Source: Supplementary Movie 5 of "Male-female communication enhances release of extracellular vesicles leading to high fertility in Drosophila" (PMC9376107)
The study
The authors use Drosophila genetics and imaging to examine the secretory cells (SSC) that surround the spermatheca, a sperm-storage organ of the female reproductive tract, and how they communicate with the rest of the tract.

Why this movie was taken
It belongs to the description of their ex vivo culture of dissected spermathecae. Two live spermathecae from females 72 h after mating are shown side by side: left, Schneider's medium alone (Ctrl); right, medium with 10 µM 20-hydroxyecdysone (Ecdy). Green is CD63-GFP, a tagged mammalian membrane protein (tetraspanin) expressed in the SSC, which labels endosomes and the end apparatus reservoir, a membrane compartment at the cell side facing the lumen. Red is nuclear RFP in SSC nuclei. The SSC are arranged radially around the lumen. Confocal imaging; scale bars 20 µm. The description gives one stack every 3 min over 75 min, but the printed clock runs from 00:00 to 26:01 (units not given, probably min:s), so the true interval is unsure.

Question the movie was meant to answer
How do the CD63-GFP-labelled compartments of the SSC behave over time in culture, with and without ecdysone?

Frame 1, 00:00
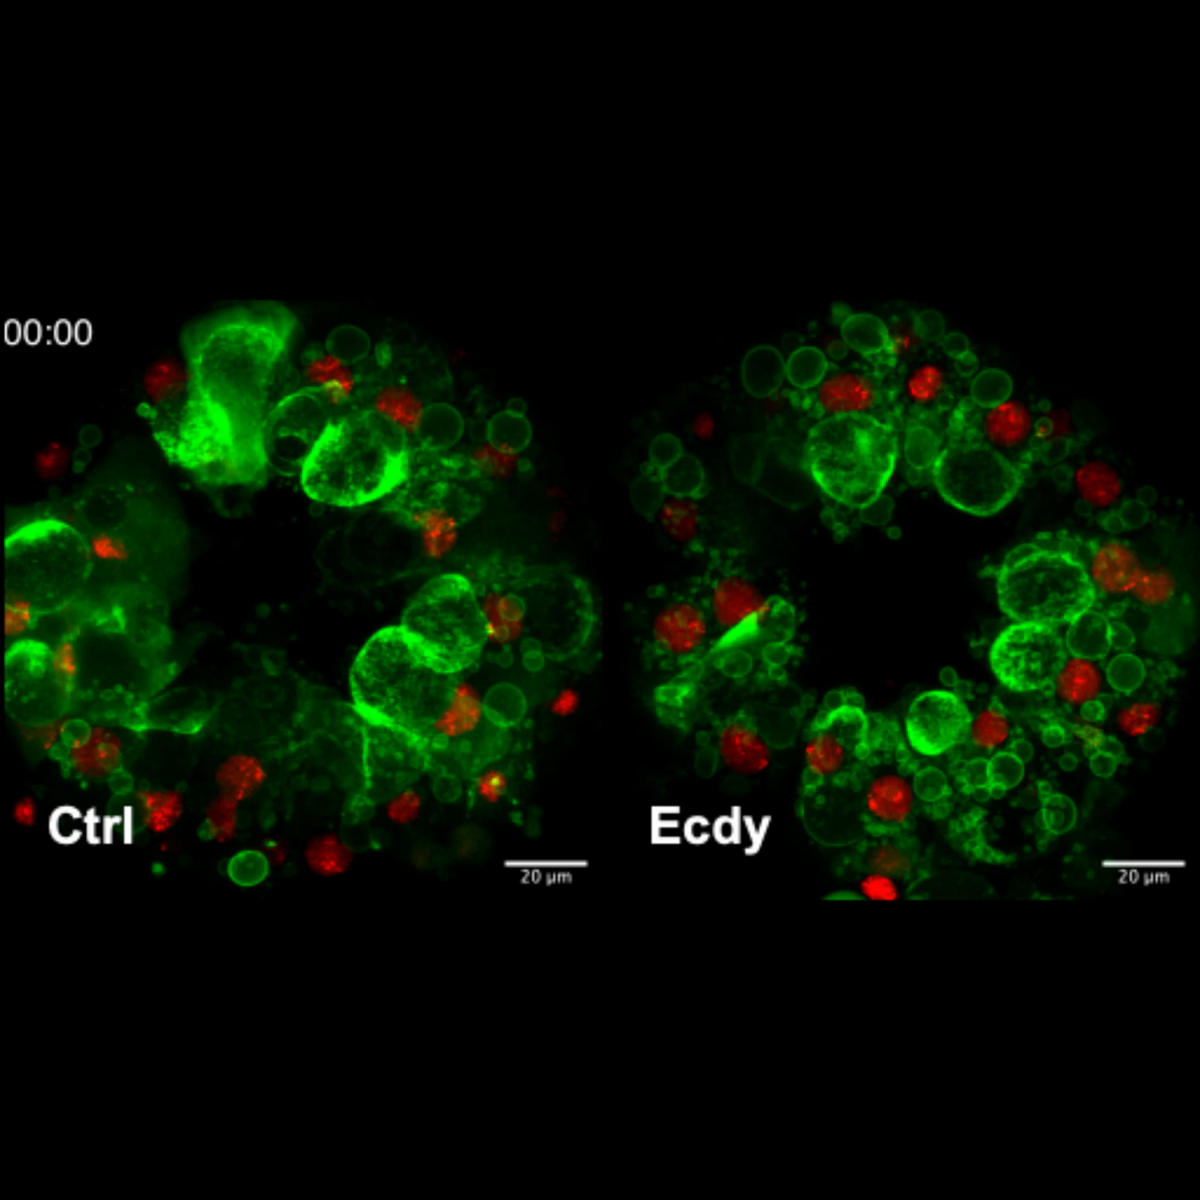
The spermathecal secretory cells (SSC) form a radial gland around the dark, unlabelled centre, which contains the cuticle-lined lumen where sperm are stored. From other work, each SSC secretes into an end apparatus, an extracellular reservoir at its apical side that drains through a cuticular canal into the lumen (PMC5427495). SSC products recruit sperm to the spermatheca, keep sperm motile in the seminal receptacle and sustain egg-laying (PMC3210755). CD63-GFP marks the reservoir membrane and endosomes, so it can report both secretory storage and membrane traffic. The experiment asks whether these compartments move, fuse, swell or empty ex vivo, and whether 20-hydroxyecdysone, a steroid acting mainly through the nuclear receptor EcR, changes this.

Large CD63-lined sacs, about 15 to 23 µm across, lie mostly toward the lumen, with many nuclei farther out, as expected for polarised SSC. They are probably reservoirs, but dilated ones: in this study's shorter live movie, reservoirs look like compact, CD63-filled bodies only 6 to 8 µm wide. Smaller CD63 rings, up to about 10 µm, and puncta fill the cytoplasm, probably endosomes. In control, some nuclei look squeezed and a few cells carry diffuse GFP, possibly from stress or higher expression. The ecdysone-treated gland has rounder nuclei and many discrete vesicles. With one organ per condition, these starting differences cannot be credited to the hormone.

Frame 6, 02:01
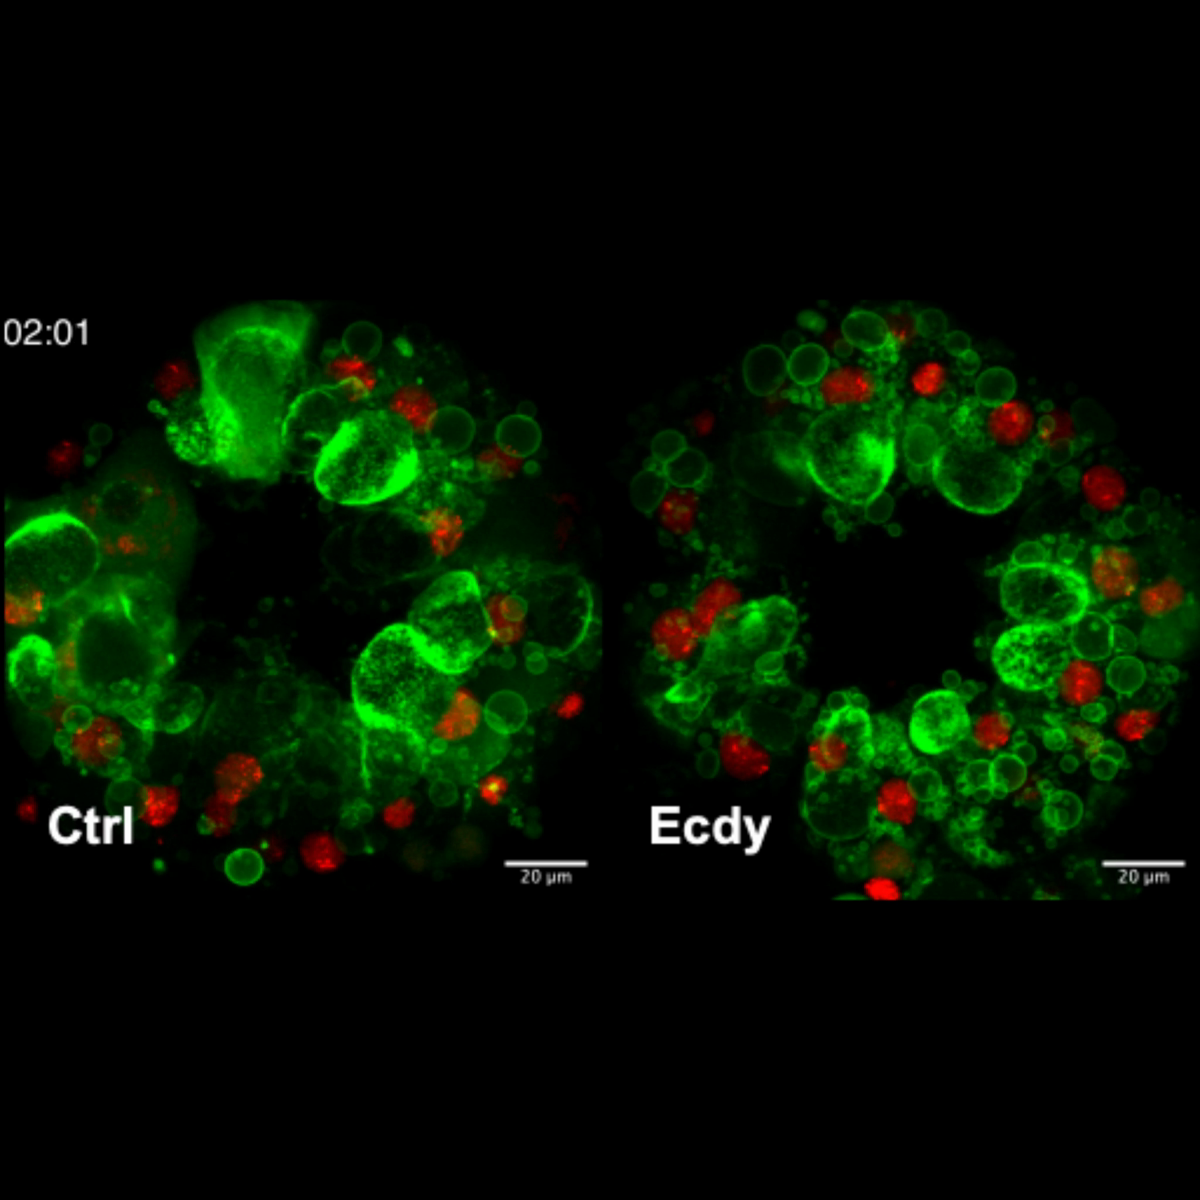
Both glands keep most of their large CD63 compartments intact and in the same cells, with no clear whole-reservoir emptying. The membranes remodel locally instead. In the ecdysone-treated gland, one lumen-facing compartment changes from a compact, bright fold to a broader, irregular outline, while the adjacent nucleus shifts away from the lumen. Unfolding or filling of a reservoir could do this, as could the structure turning within the optical section. Most nearby vesicle rings remain separate, so fusion is not evident.

In control, much of the gland shifts together, which is probably drift or relaxation of the tissue. One diffusely GFP-positive cell behaves differently: its compact nuclear RFP weakens and red specks appear around it. This could mean nuclear damage in a stressed cell, or simply a changing focal plane. A dark, rounded space nearby also becomes clearer, but a single plane cannot show whether it is swelling. So far, no difference can be assigned to ecdysone.

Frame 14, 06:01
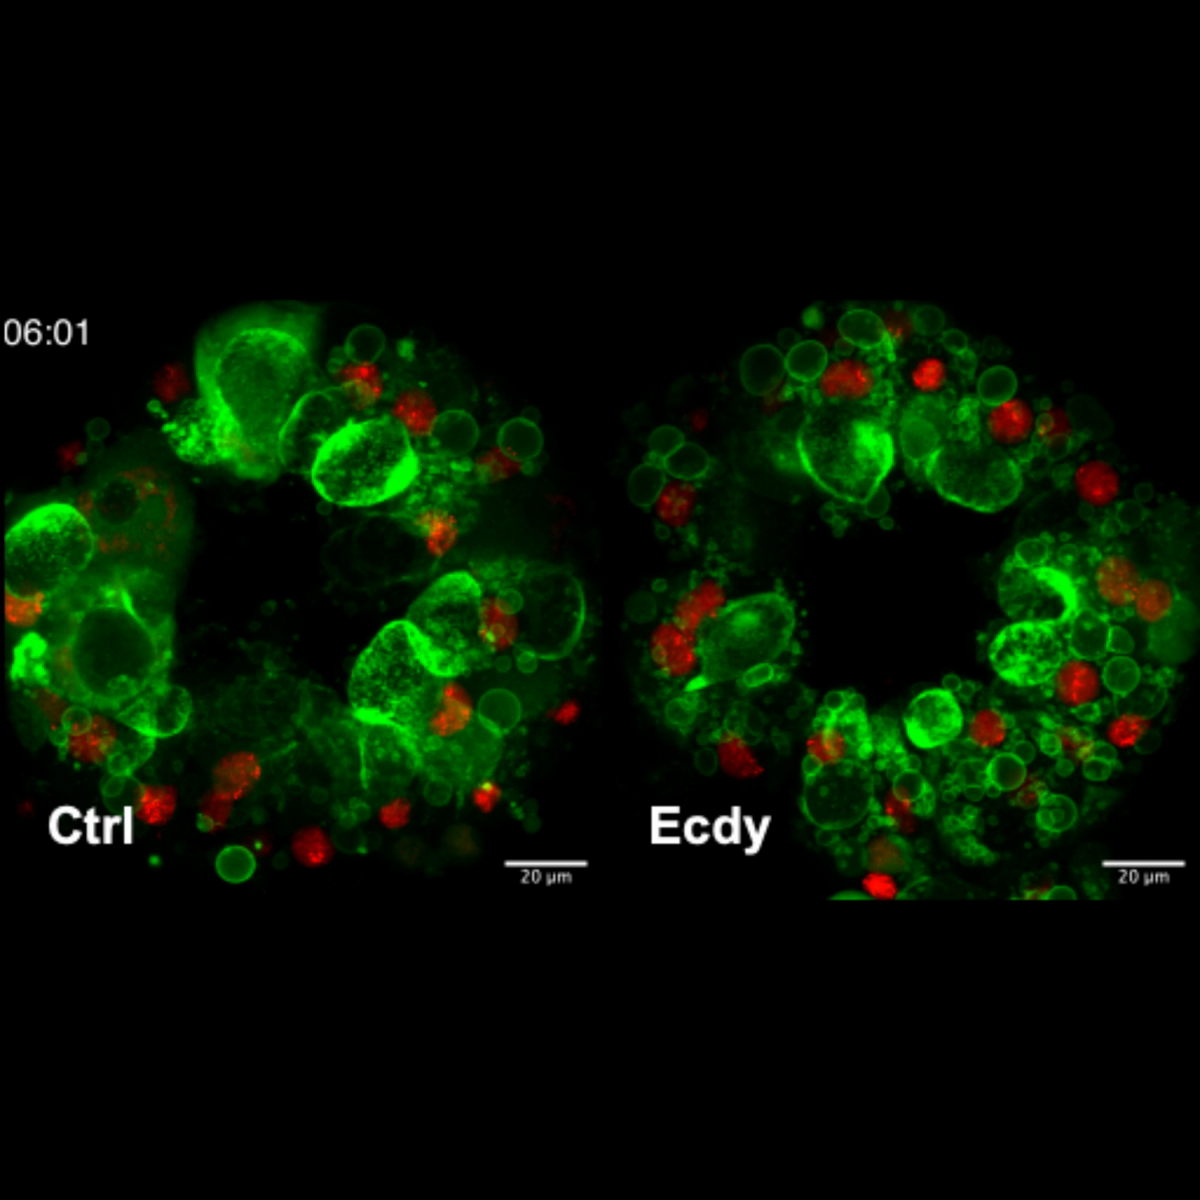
Individual SSC compartments now lose their rounded form while their neighbours stay full, so each cell seems to act on its own. In control, a compartment at the outer edge of the gland goes from a sac with a bright cap to a small, crumpled, bright body around clock 04:00. The whole gland jumps out of position for that one stack, but the crumpled form remains after everything else returns. The ecdysone-treated change is gradual: the nucleus-facing wall of a large lumen-facing reservoir, already thickening by 02:01, grows through successive stacks into a bright crescent by 06:01. Its lumen-facing outline fades but can still be followed, so partial loss of volume and gathering of CD63 membrane on one side fit better than complete emptying. Discharge through the canal, leakage or rupture could cause either change; no released material is visible. A compact, CD63-rich body is also how reservoirs look in this study's other live movies, so condensation need not mean damage.

On the opposite side of the ecdysone gland, the earlier folded compartment smooths into an oval, favouring unfolding or refilling, though rotation remains possible.

In the stressed-looking control cell, the compact nuclear RFP has dropped to less than a third of its starting brightness and RFP is dispersed around a dark round body, making nuclear damage more likely. Volume loss occurs in both glands, so it does not require added ecdysone.

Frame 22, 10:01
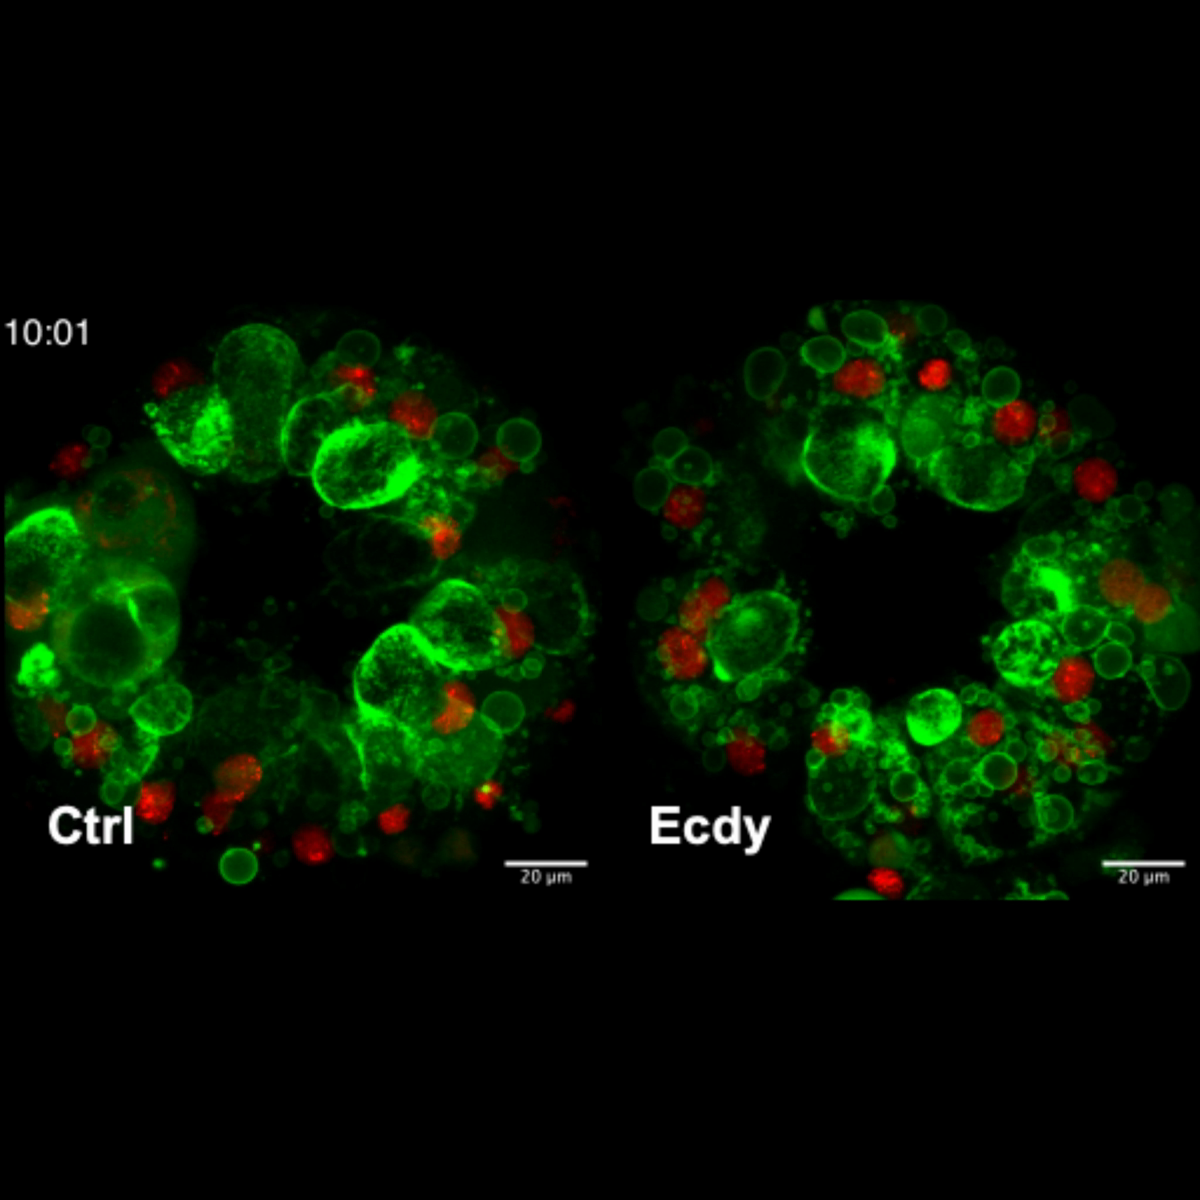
SSC failures now appear in both glands. A control SSC at the outer side of the gland probably loses its plasma membrane integrity: its diffuse GFP is still strong at 07:00 and drops in a single stack by 08:00, while the large CD63-lined compartment inside persists with a thin, dim outline. Membrane-bound CD63 should not vanish that way, so the lost pool was probably soluble, perhaps cleaved GFP. The granular body beside it then rounds up and crumples; its brief sac-like look near 09:00 comes when the section level changes for one stack.

In the ecdysone-treated gland, an SSC region at the outer edge clears between about 08:00 and 10:01. CD63 signal there falls almost to background, leaving a dark area with scattered puncta, while the nearby nucleus is displaced inward and dims and a thin-walled vesicle moves outward. Neighbouring rings and nuclei hold still, so focus alone is unlikely. Swelling with diluted cytoplasm, an early form of cell damage, would fit; a vacuole or a cell sliding into the section would too.

A second control compartment, also at the outer edge, keeps a smooth dome until about 09:00, then becomes a granular cap, again fitting volume loss. A folded control compartment and the oval one with ecdysone round up, which supports filling or relaxation there. The crescent in the ecdysone gland condenses into a solid fold. Damage in both conditions gives no sign of hormone protection.

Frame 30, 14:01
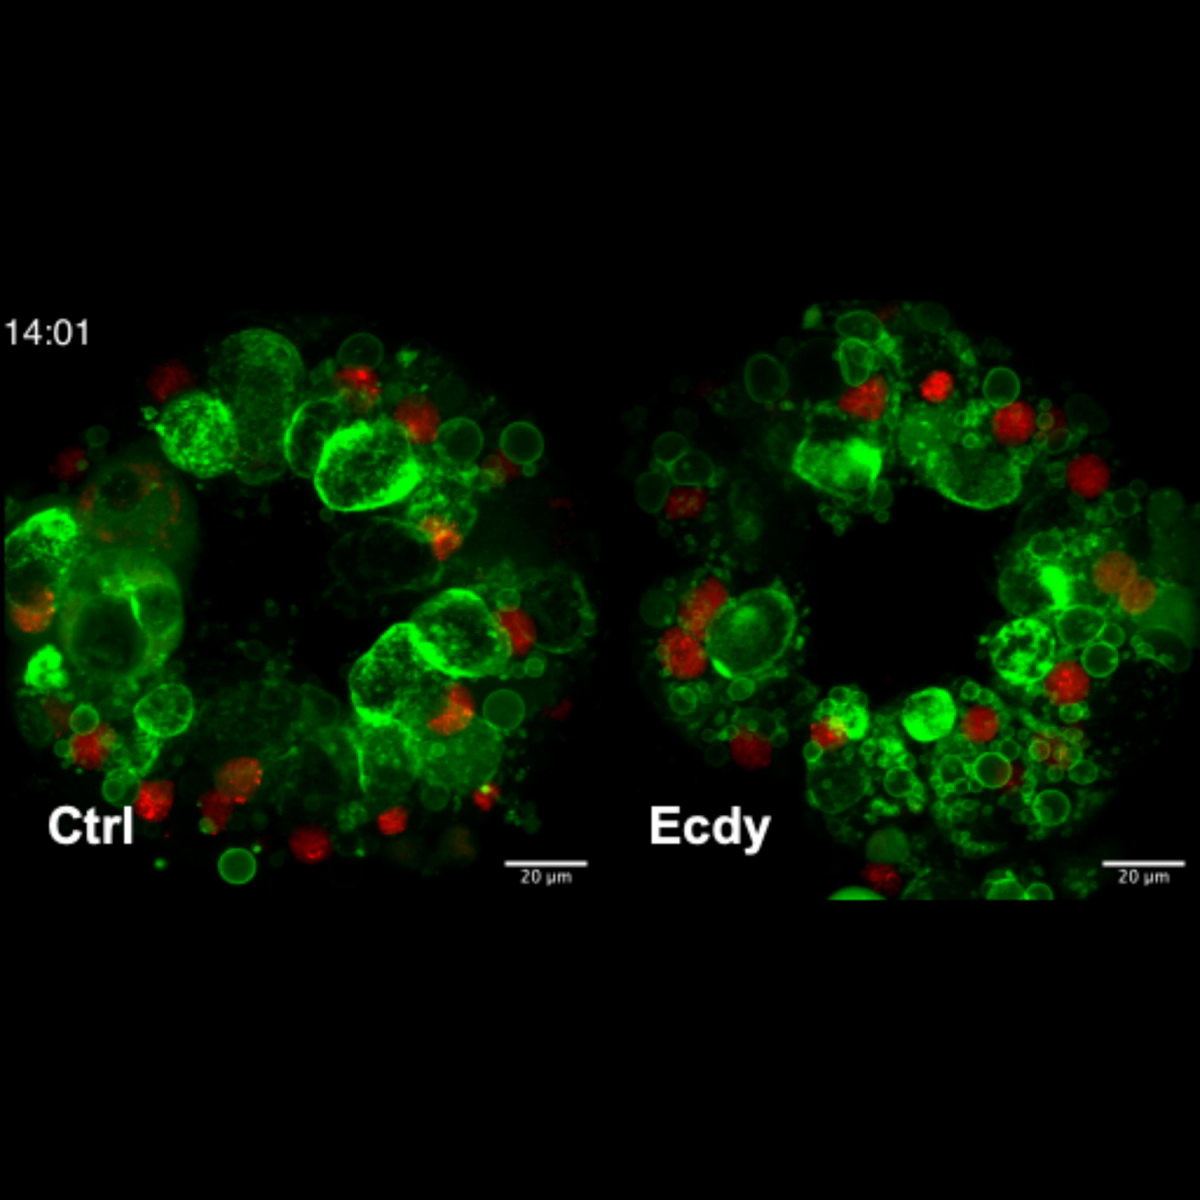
A reservoir-like compartment in an ecdysone-treated SSC deflates over several stacks. From about 11:00 its rounded, nucleus-facing side sinks toward the lumen, and its depth falls from nearly 20 µm to about 14 µm. By 14:01 it is a shallow sac with CD63 concentrated in a bright fold, and a dark gap lies between it and its nucleus. Its lumen-facing edge hardly moves, so the compartment probably loses contents faster than its membrane is retrieved. Slow drainage through the canal or a leak could do this. However, the nucleus and nearby vesicles also shift, so local tilting may contribute. No released material is visible, so secretion is not shown.

In control, the crumpled dome at the outer edge goes on condensing: its granular wall thickens into a bright cap and a dark space opens between it and its nucleus, so this loss of volume is continuing rather than a single event. The granular body beside the cell that lost its diffuse GFP rounds into a speckled ball at the end of the interval. This reverses its crumpling, so shape alone is no sure sign of permanent emptying. Most vesicle rings in both glands stay separate and similar in size. The cleared region at the edge of the ecdysone gland remains dark, with its scattered puncta, and does not recover.

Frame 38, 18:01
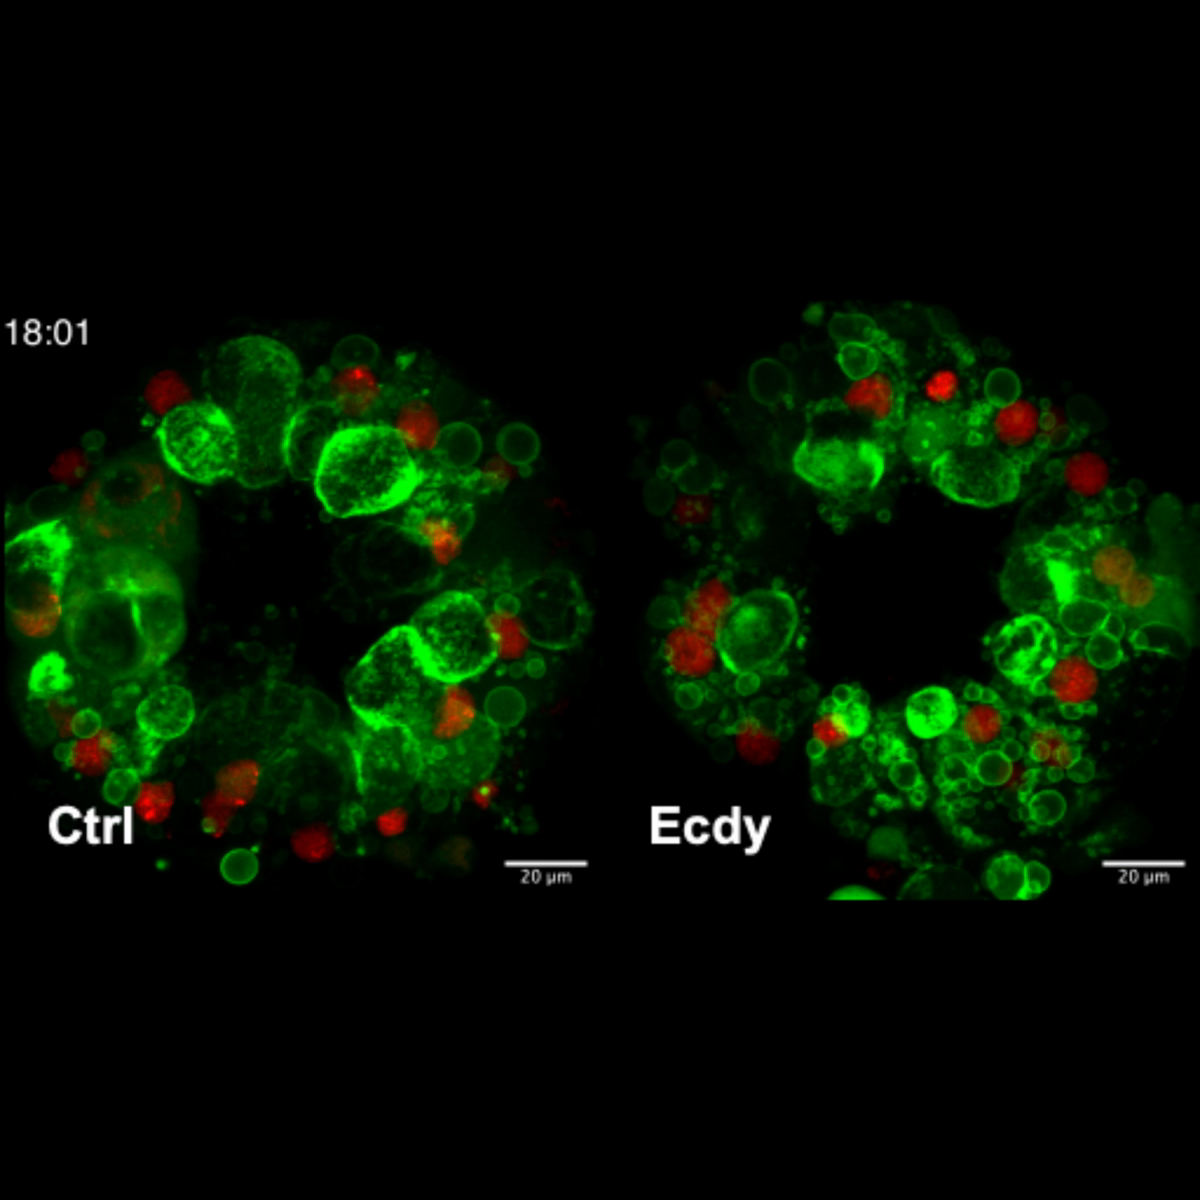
Both glands spend most of this interval in a quiet phase, with no new sudden collapse. Most large CD63 compartments and vesicle rings stay separate, so neither bulk discharge nor widespread fusion is evident.

The ecdysone-treated reservoir that had been flattening now looks like a smoother oval. Its concentrated fold has spread into a broader wall, though the dark gap beside its nucleus remains. Its earlier deflation therefore did not continue to complete emptying. The membrane may be relaxing or the compartment partly refilling, but a turn in the optical section is also possible: around the edge of this gland a nucleus fades to specks and a pair of large vesicles comes into view, while other nuclei keep their brightness. That pattern is slow sliding or tilting of the gland, not bleaching.

In control, the condensing dome shrinks further into a narrow, bright wedge beside its nucleus. The speckled ball keeps its round shape while its granular interior gives way to a clearer rim with internal strands. That change comes mainly at the end, when several nuclei and faint compartments also change in sharpness, so a new section level could explain it. The stressed control cell's dispersed RFP does not recover, which fits lasting damage. No ecdysone-specific response is evident.

